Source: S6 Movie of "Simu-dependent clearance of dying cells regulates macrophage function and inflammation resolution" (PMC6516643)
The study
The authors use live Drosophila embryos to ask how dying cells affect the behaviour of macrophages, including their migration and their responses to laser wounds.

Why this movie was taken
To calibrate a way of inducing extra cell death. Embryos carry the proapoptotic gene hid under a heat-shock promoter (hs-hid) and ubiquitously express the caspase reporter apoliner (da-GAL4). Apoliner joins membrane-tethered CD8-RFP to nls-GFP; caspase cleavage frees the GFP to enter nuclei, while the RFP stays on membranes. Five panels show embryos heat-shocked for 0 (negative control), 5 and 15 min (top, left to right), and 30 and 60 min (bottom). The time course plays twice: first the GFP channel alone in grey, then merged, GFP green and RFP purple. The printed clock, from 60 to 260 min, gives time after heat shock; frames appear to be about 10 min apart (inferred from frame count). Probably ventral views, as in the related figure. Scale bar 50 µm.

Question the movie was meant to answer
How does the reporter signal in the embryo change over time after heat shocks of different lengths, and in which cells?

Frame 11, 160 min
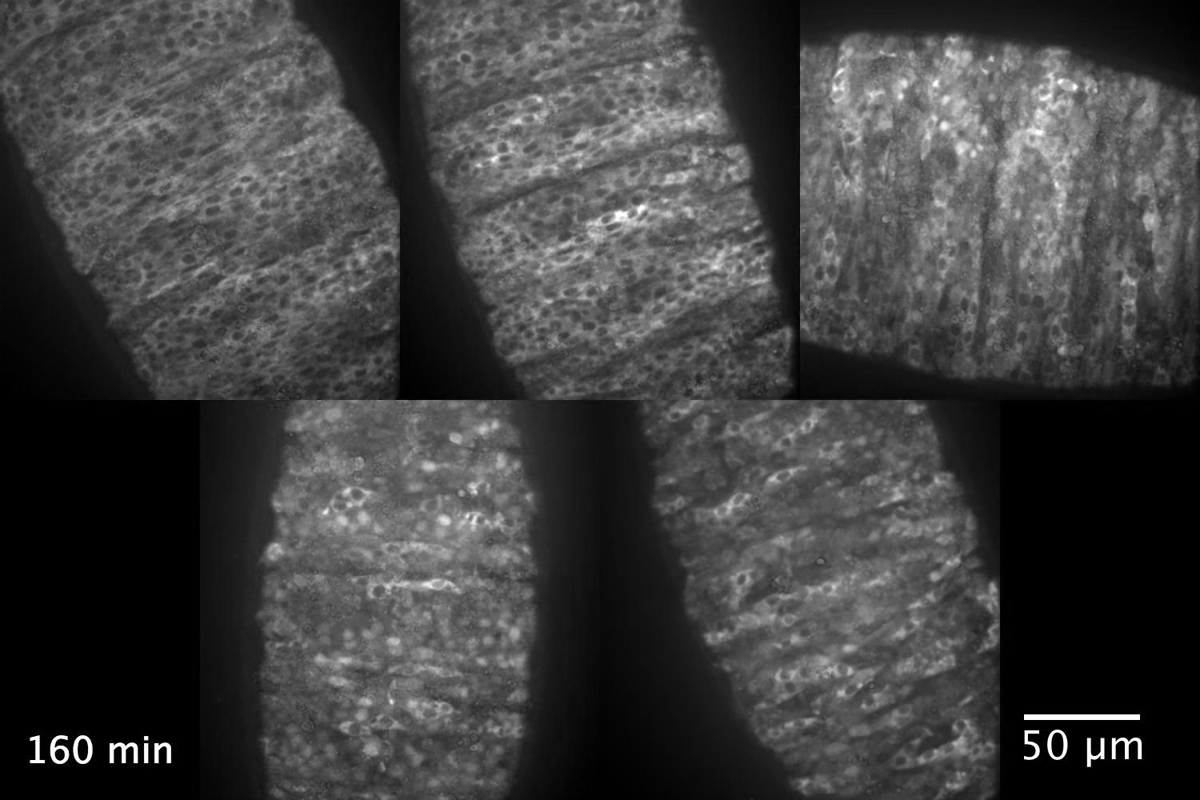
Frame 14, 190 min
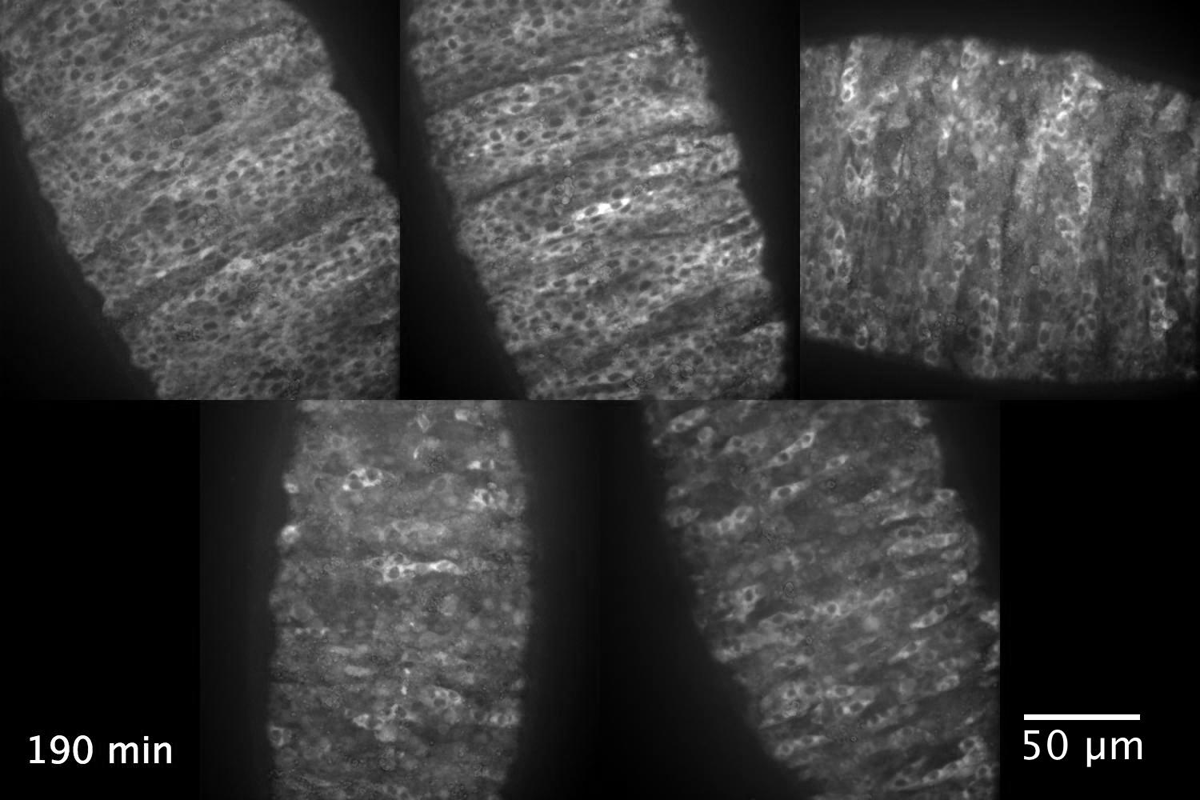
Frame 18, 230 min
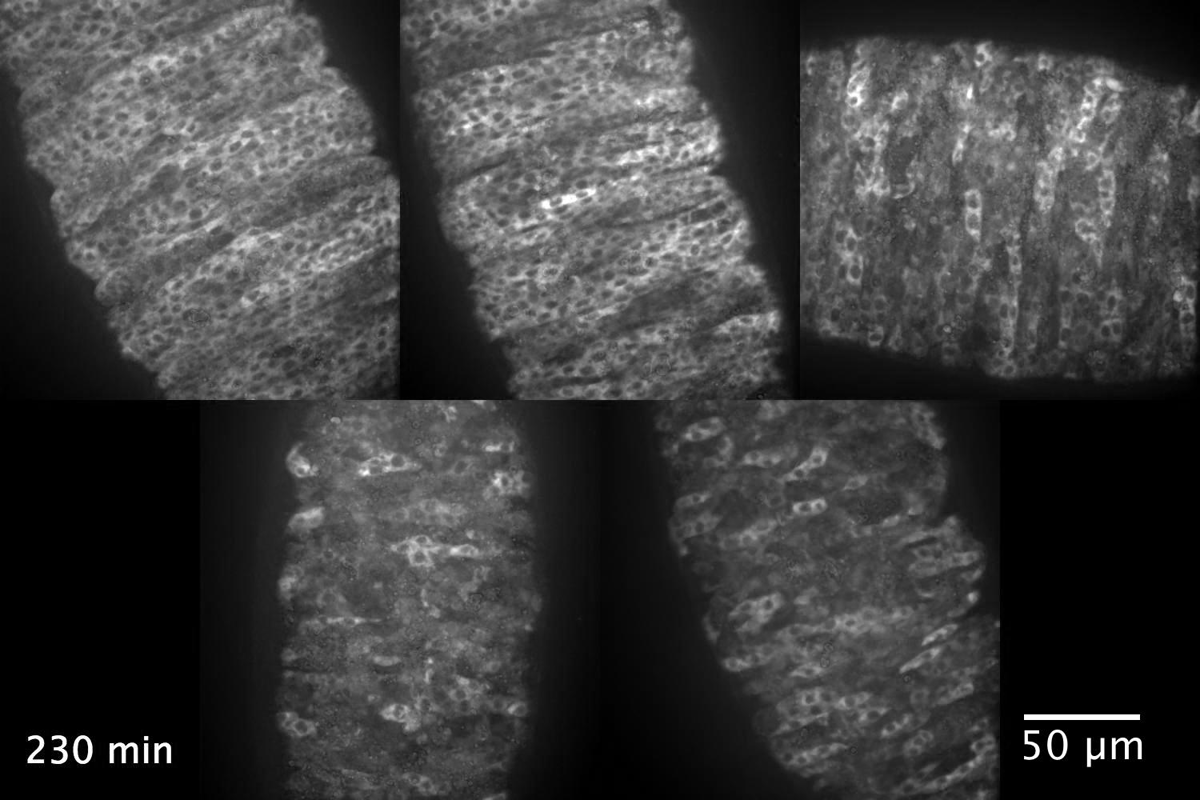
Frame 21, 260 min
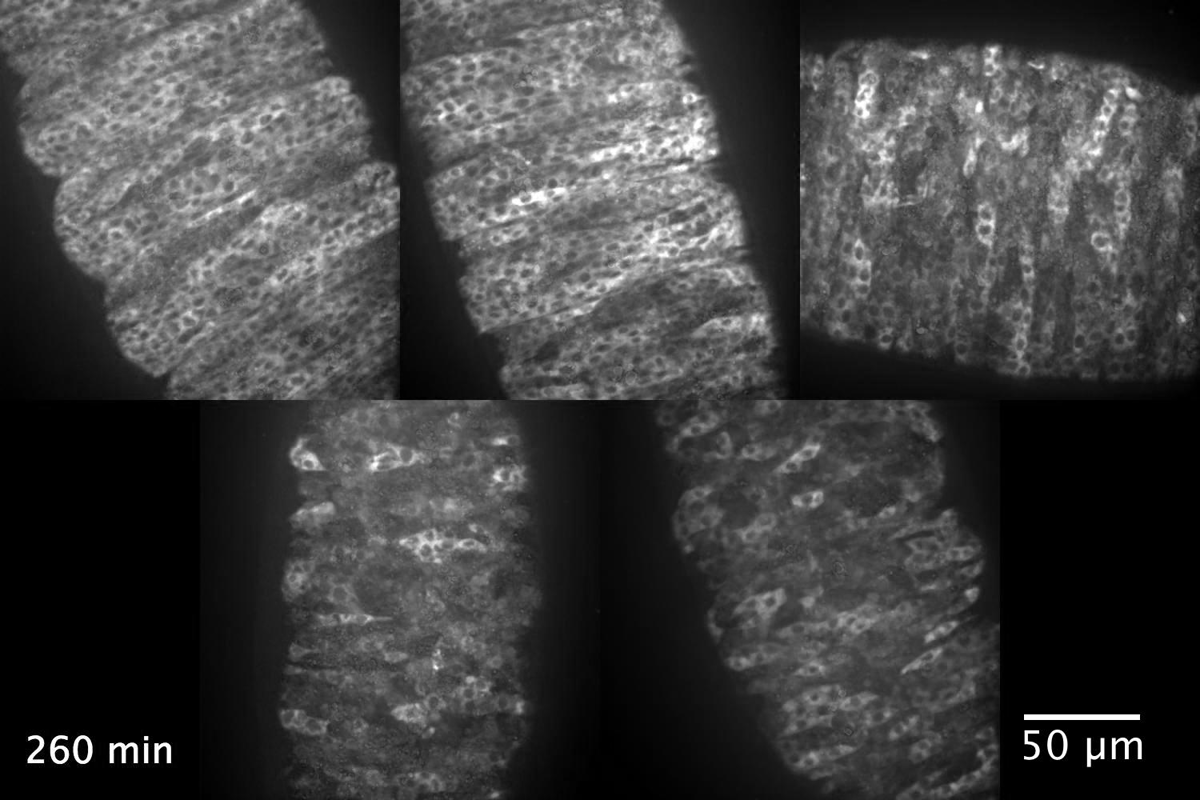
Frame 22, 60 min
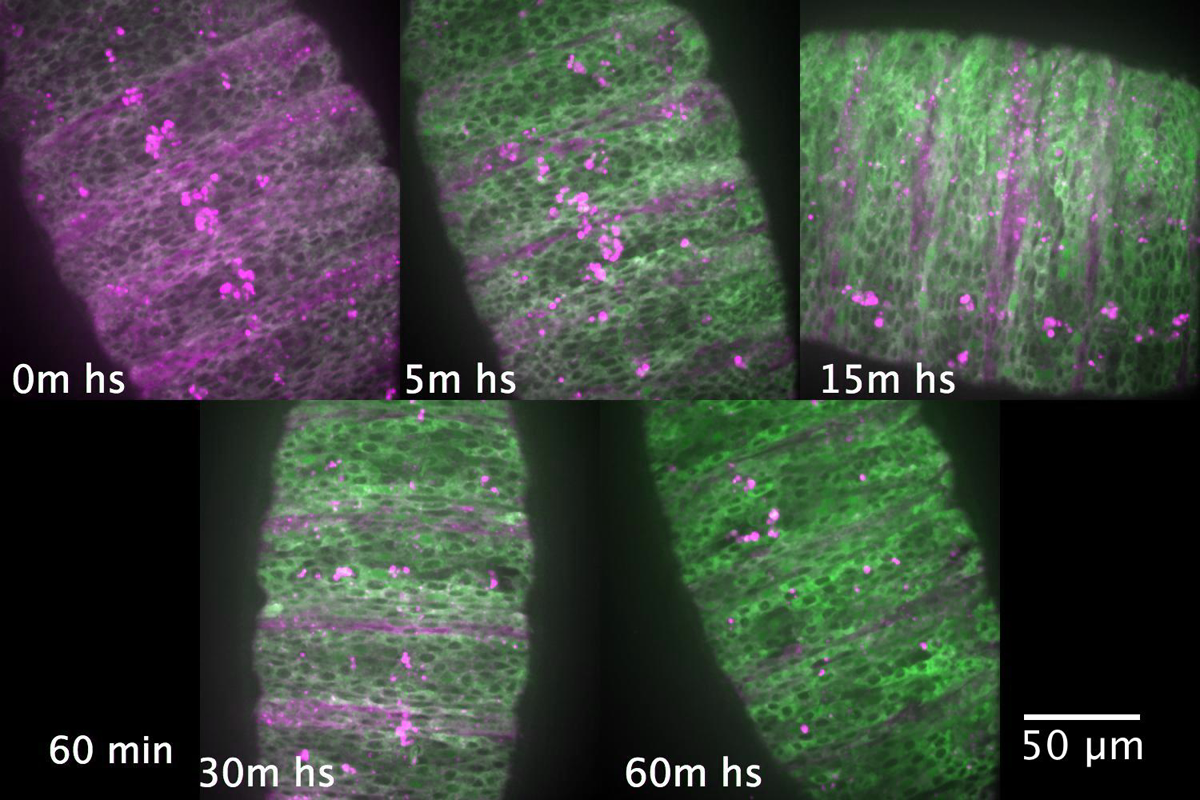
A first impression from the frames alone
Dark-nucleus cells emerge late from tissue that had become a caspase-positive haze. Seen: dimly outlined cells with dark nuclei become more numerous from about 200 min and form nearly continuous patches near one edge by 260 min. Nothing equally clear appears in the 30 or 60 min embryos. Inference: survivors may be spreading or making new sensor, or cells may have recovered after brief caspase activity (recovery is known in other fly tissues, PMC4865370). A focal shift, or a deeper layer being uncovered, remains possible.

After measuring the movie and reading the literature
Some spared skin cells become clearer with time
In one fly embryo given a moderate dose of a death gene, healthy-looking skin cells become easier to see after about three hours; of nine that could be followed clearly, six looked healthy all along, and none was shown to have recovered from starting to die.

The movie calibrates a heat-shock-driven death gene, hid, in fly embryos whose sensor sends GFP into the nucleus when caspases cut it. A healthy cell is a bright ring around a dark nucleus. The first reader saw such cells become common late in the 15 min embryo and asked whether they were survivors or had recovered.

What the tests leave open comes first. No z-stack or caspase-history reporter exists, there is one embryo per dose, and automated tracking did not show that most late cells had always been dark: 24 of 59 did, 24 were intermediate and 11 rose above the ring. Enlargement of survivors failed its test (9 of 19), and loss of bright neighbours could not be measured specifically.

The observation is partly right. Ring-like cells become plainer by eye, and detections rise from 6.9 to 11.8 per 10,000 pixels while falling at 30 min and staying flat without heat shock; they also rise at 5 min. The numbers are loose: of 32 audited strong detections only 9 were clear cells. Tissue drifts about 51 um along and 19 um down, and 38 of 149 detections came from outside the first field. In tissue always in view the trend remains, away from the edge as well as near it. Dark-nucleus cells are plain at 30 and 60 min too.

Among the 9 clear cells, 6 had a dark nucleus in every sampled frame, 3 had a pale interval and none had a plainly bright nucleus. Part of the lower right patch can be followed as the same dark-nucleus cells from 60 to 260 min. For these the reader's refutation test is met. The paper says dying cells delaminate by 4.5 h, so spared cells standing out then is ordinary. Why they were spared is untested.

Recovery is neither shown nor excluded. The excess of transient GFP rises, 11 of 59 against 6 of 159, shrinks to P=0.11 with longer tracks, includes tracking errors, and is what haze from dying neighbours would give. GFP-only tracking finds the same rate without heat shock. One cell, track 88, is suggestive, but haze explains it as well.

S3 Fig's caspase plot is cumulative and ends at 130 min, so it could not show either outcome; Fig 5 and S1 Fig do not address it. CasExpress found few embryonic cells surviving executioner caspase, while wing-disc cells can. The fair reading is modest: some spared cells become easier to see.

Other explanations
1. Recovery after brief caspase activity, about 10%. FOR: one site (panel x about 182, y about 308; track 88) keeps an RFP nuclear shadow while GFP nucleus/ring goes 0.85 (60 min), 1.06 (130), 0.77 (260), nuclear GFP 100 to 131 then down. With an RFP shadow, transient ratios >1.05: 11/59 at 15 min versus 3/50 (0 min) and 3/109 (5 min), pooled Fisher P=0.0008, treating tracks as independent though each dose is one embryo. AGAINST: tracks reaching 90 min give 9/49 versus 13/145, P=0.11; GFP-only tracking gives the unheated embryo the same rate, 11/38 versus 35/116; several of the 11 are visible tracking errors or a bright cell replaced by a neighbour; track 88's GFP-RFP correlation falls to about 0, never negative, as haze would also give; 0 of 9 clear audited cells had a bright nucleus.
2. Tissue moving or rolling into view: contributes (38/149), not the whole trend.
3. General rise in ring contrast with development or sensor build-up, about 15% as main cause: the 5 min embryo rises too; the 0 min one does not.
4. Focal shift or deeper layer uncovered, about 15% as main cause: S3 Fig describes projections, but z range and focus of S6 are unknown; 3 of 9 clear cells have a pale interval that a focus or haze change could cause.
5. New cells by division: none noticed; 10 min sampling cannot exclude it.

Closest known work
Nearest opened: PMC6516643 (source; passages and figures): same embryos, dying cells delaminate; survivors not described.
PMC4865370 CasExpress (opened in part): survival of caspase-3 activation is widespread in later tissues, few cells in embryos, robust embryonic signal only in salivary gland; weakens the recovery reading.
PMC7664998 (passages): wing-disc cells survive transient rpr, heat shock or X-ray caspase activation; different tissue, permanent history reporter.
PMC4355673 CaspaseTracker (passages): recovery in egg chambers.
PMC13687027 (passages): many pupal notum cells transiently activate caspases and survive.
PMC6231689 (passages): EGFR signalling limits endogenous hid in embryonic epidermis; heat-shock hid not met there.
PMC9942801 (abstract only): HeLa cells survive moderate caspase-3 activation.
Left as new: only the description that spared dark-nucleus epidermal cells remain and stand out late in one 15 min hs-hid embryo (6 of 9 clear cells followed). No search found it described, nor recovery in this tissue; 9 of 10 searches used.

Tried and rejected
My first draft said most followed cells had looked healthy all along and that survivors enlarged as neighbours left. Withdrawn: tracked counts are 24/59 and 11/24, area grew in 9/19, and bright-blob counts are not specific. Kept only 6 of 9 clear cells.
GFP-only back-tracking as a recovery test: rejected by the unheated control. First version pinned tracks at the margin and crashed (fixed in 14). Rising ratio back along tracks (0.77 to 0.97): selection plus drift, also in controls. GFP-RFP sign flip: 6/128 versus 0/157 and 0/167, only 3 with an RFP shadow, none a clean conversion by eye. Manual sites with recentring drift not relied on. 30 and 60 min embryos counted but not back-tracked.

